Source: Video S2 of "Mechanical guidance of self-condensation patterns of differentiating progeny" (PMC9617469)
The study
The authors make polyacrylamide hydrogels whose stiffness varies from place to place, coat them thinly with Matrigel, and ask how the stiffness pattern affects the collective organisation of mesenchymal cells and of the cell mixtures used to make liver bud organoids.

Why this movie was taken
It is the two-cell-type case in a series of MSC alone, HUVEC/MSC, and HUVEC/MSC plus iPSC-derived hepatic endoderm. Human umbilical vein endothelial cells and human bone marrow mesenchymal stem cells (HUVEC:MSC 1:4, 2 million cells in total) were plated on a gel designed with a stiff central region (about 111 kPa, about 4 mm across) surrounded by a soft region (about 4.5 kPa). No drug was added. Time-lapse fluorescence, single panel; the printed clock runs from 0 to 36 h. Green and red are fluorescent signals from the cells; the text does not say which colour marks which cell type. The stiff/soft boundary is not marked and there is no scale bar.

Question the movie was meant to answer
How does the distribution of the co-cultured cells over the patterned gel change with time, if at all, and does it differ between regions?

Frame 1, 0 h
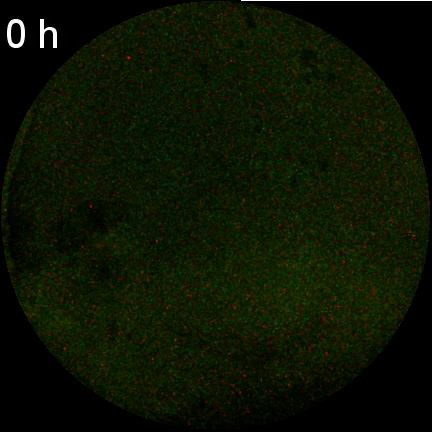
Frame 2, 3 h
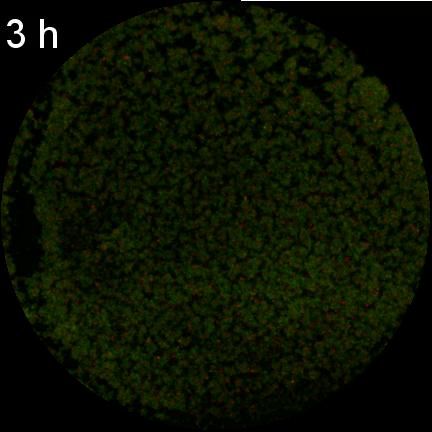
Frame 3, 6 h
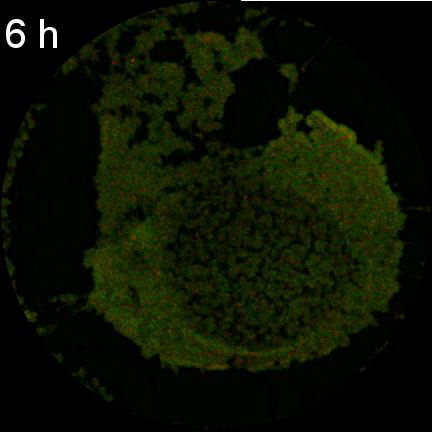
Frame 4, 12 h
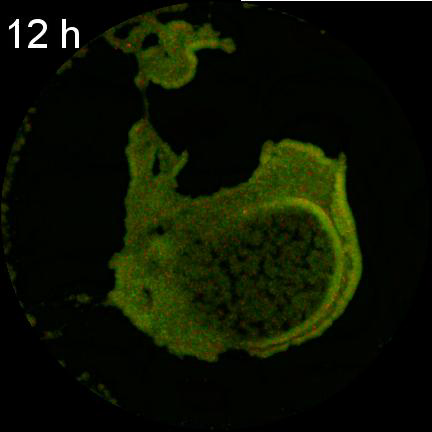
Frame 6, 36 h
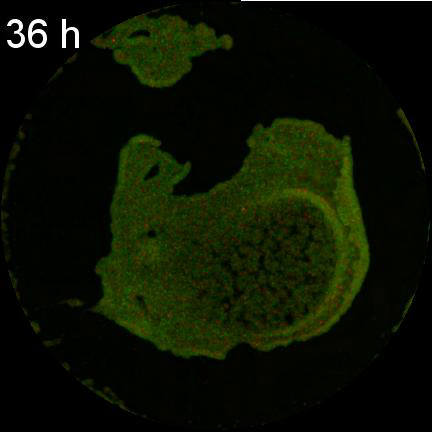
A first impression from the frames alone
Contraction partly reverses: the sheet regains area instead of becoming a bud. Frames: the main sheet covers about 13% more area at 36 h than at 12 h, while rims broaden and fade and total signal does not rise. Knowledge: mixtures containing MSCs are known for contraction-driven condensation, so reversal is not the expected direction. Per the earlier notes, the MSC-only film kept shrinking. Inference: the layer may have crossed from contraction-dominated to spreading-dominated behaviour, as in models of active tissue wetting. HUVECs, lower MSC number or matrix deposition are candidate causes, and proliferation masked by a diluting dye is another. There is one film per condition.

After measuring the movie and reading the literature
A shrunken cell sheet spreads out again
In the one well filmed, a sheet of blood-vessel and mesenchymal cells that had pulled itself inward by 12 hours was about 13% larger at 36 hours, because tissue outside its sparse core had stretched; why it did so was not tested.

Endothelial and mesenchymal cells plated together on this patterned gel first draw into one sheet. The first reader saw that the sheet is larger at 36 h than at 12 h. In this one sheet, in one of one HUVEC/MSC movie, that is correct: the gain is 12.4 to 13.4% at ten of ten thresholds once the detached remnant is excluded. Magnification does not explain it, since edge debris changes scale by only -0.5%.

The cause has not been tested. There is no replicate film, no myosin inhibition, no traction measurement and no cell tracking.

What is seen is uneven stretching. The tissue left of the sparse core expands to 1.20 times its area. The core reads 0.94, but the debris used as a reference itself reads 0.97, so core compaction is weak evidence. Green total in the main component changes by -2.5%, which suits thinning of existing tissue more than growth; red falls by 10%, and the upper right dims more than dilution predicts. The remnant in the same well does not clearly expand, and a sparse fit along the bottom edge points the other way (0.87).

The clock needs care. The movie's 24 h picture repeats the 12 h one. Figure 5A supplies separate pictures of the same well at 18, 24 and 30 h, and by eye the sheet widens gradually, most clearly after 24 h. The paper therefore shows the regain but writes only that the result is wider and loosely packed. In Figure 5C, eight samples, the soft-region mean is lowest at 30 h and higher at 36 h, with overlapping error bars; it falls from 12 to 24 h. Figure S5C shows another HUVEC/MSC gel broken into islands and stops at 16 h. Reversal as a general behaviour is not established.

The MSC-only film keeps shrinking and the three-cell film shrinks at the strict threshold, though not at a lower one close to background. These are single films of different mixtures and do not show that endothelial cells cause the regain.

The likeliest account is that a compressed, attached sheet relaxes or actively spreads once contraction weakens. The inferred speed, 10 to 25 um/h, allows either. Theory already contains contraction followed by spreading on a traction gradient (PMC8786814), though there it follows arrival on stiffer ground. What remains new is a single millimetre-scale example, already pictured by its authors. I score it as real, modest and mechanistically open.

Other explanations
1. Passive viscoelastic relaxation without active spreading (about 30%, included in the lead pair). For: rim broadens, green nearly conserved. Against: by eye the expansion is still under way at 36 h. Not separable with these data.
2. Recoil after the tether to the upper remnant broke (about 7% as main cause). For: bridge present at 12 h, absent at 36 h. Against: recoil shortens the horn, the gain is elsewhere, and growth continues after the tether is gone at 18 h in Figure 5A.
3. Proliferation masked by label dilution (about 8%). For: about 24 h allows some division; total signal cannot count cells. Against: local stretch accounts for most of the left-side dimming.
4. Artefact of threshold, magnification, gel swelling or clock (under 5%). Against: checks and Figure 5A. For: frame 5 is a duplicate and edge debris is unevenly placed.

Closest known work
Nearest: PMC8786814 (opened), theory of cell monolayers on a traction/stiffness gradient. Same: competition of contractility and traction, and a predicted regime of initial contraction followed by spreading. Differs: one-dimensional theory, reversal on reaching stiffer ground; here the stretch is outside the core. Left as new: one mm-scale mesenchymal/endothelial example, already pictured by the source.
PMC9617469 (source, opened): same well and panels; shows the regain without discussing it.
PMC11285874 (opened): aggregates on polyacrylamide spread, and on small micropatterns cycle between protrusion and retraction. Same: outward migration against contraction. Differs: 100 um scale, adhesive confinement, no whole-sheet contraction then regain.
PMC10189430 (not opened; abstract): migration and fusion of MSC spheroids depends on gel stress relaxation.
PMC12442610 and PMC11908352 (not opened; abstracts): active wetting in epithelial systems.

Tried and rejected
Low thresholds or heavy blur join the remnant to the main sheet at 12 h and hide the gain (for example 51,071 to 50,578 px); cutting at y = 105 removes this. First patch tracking hit its +/-16 px limit; repeated at +/-26 px with robust fits. Horn (19 patches, 0.69-1.05) and bottom (16 patches, 0.87, 0.82-0.97) are too sparse to use; the bottom value, taken at face value, is against expansion there. The first MSC script failed and was rerun. My first report stated core compaction too firmly; narrowed after comparing with the debris. Limited literature searches found no direct experimental match.

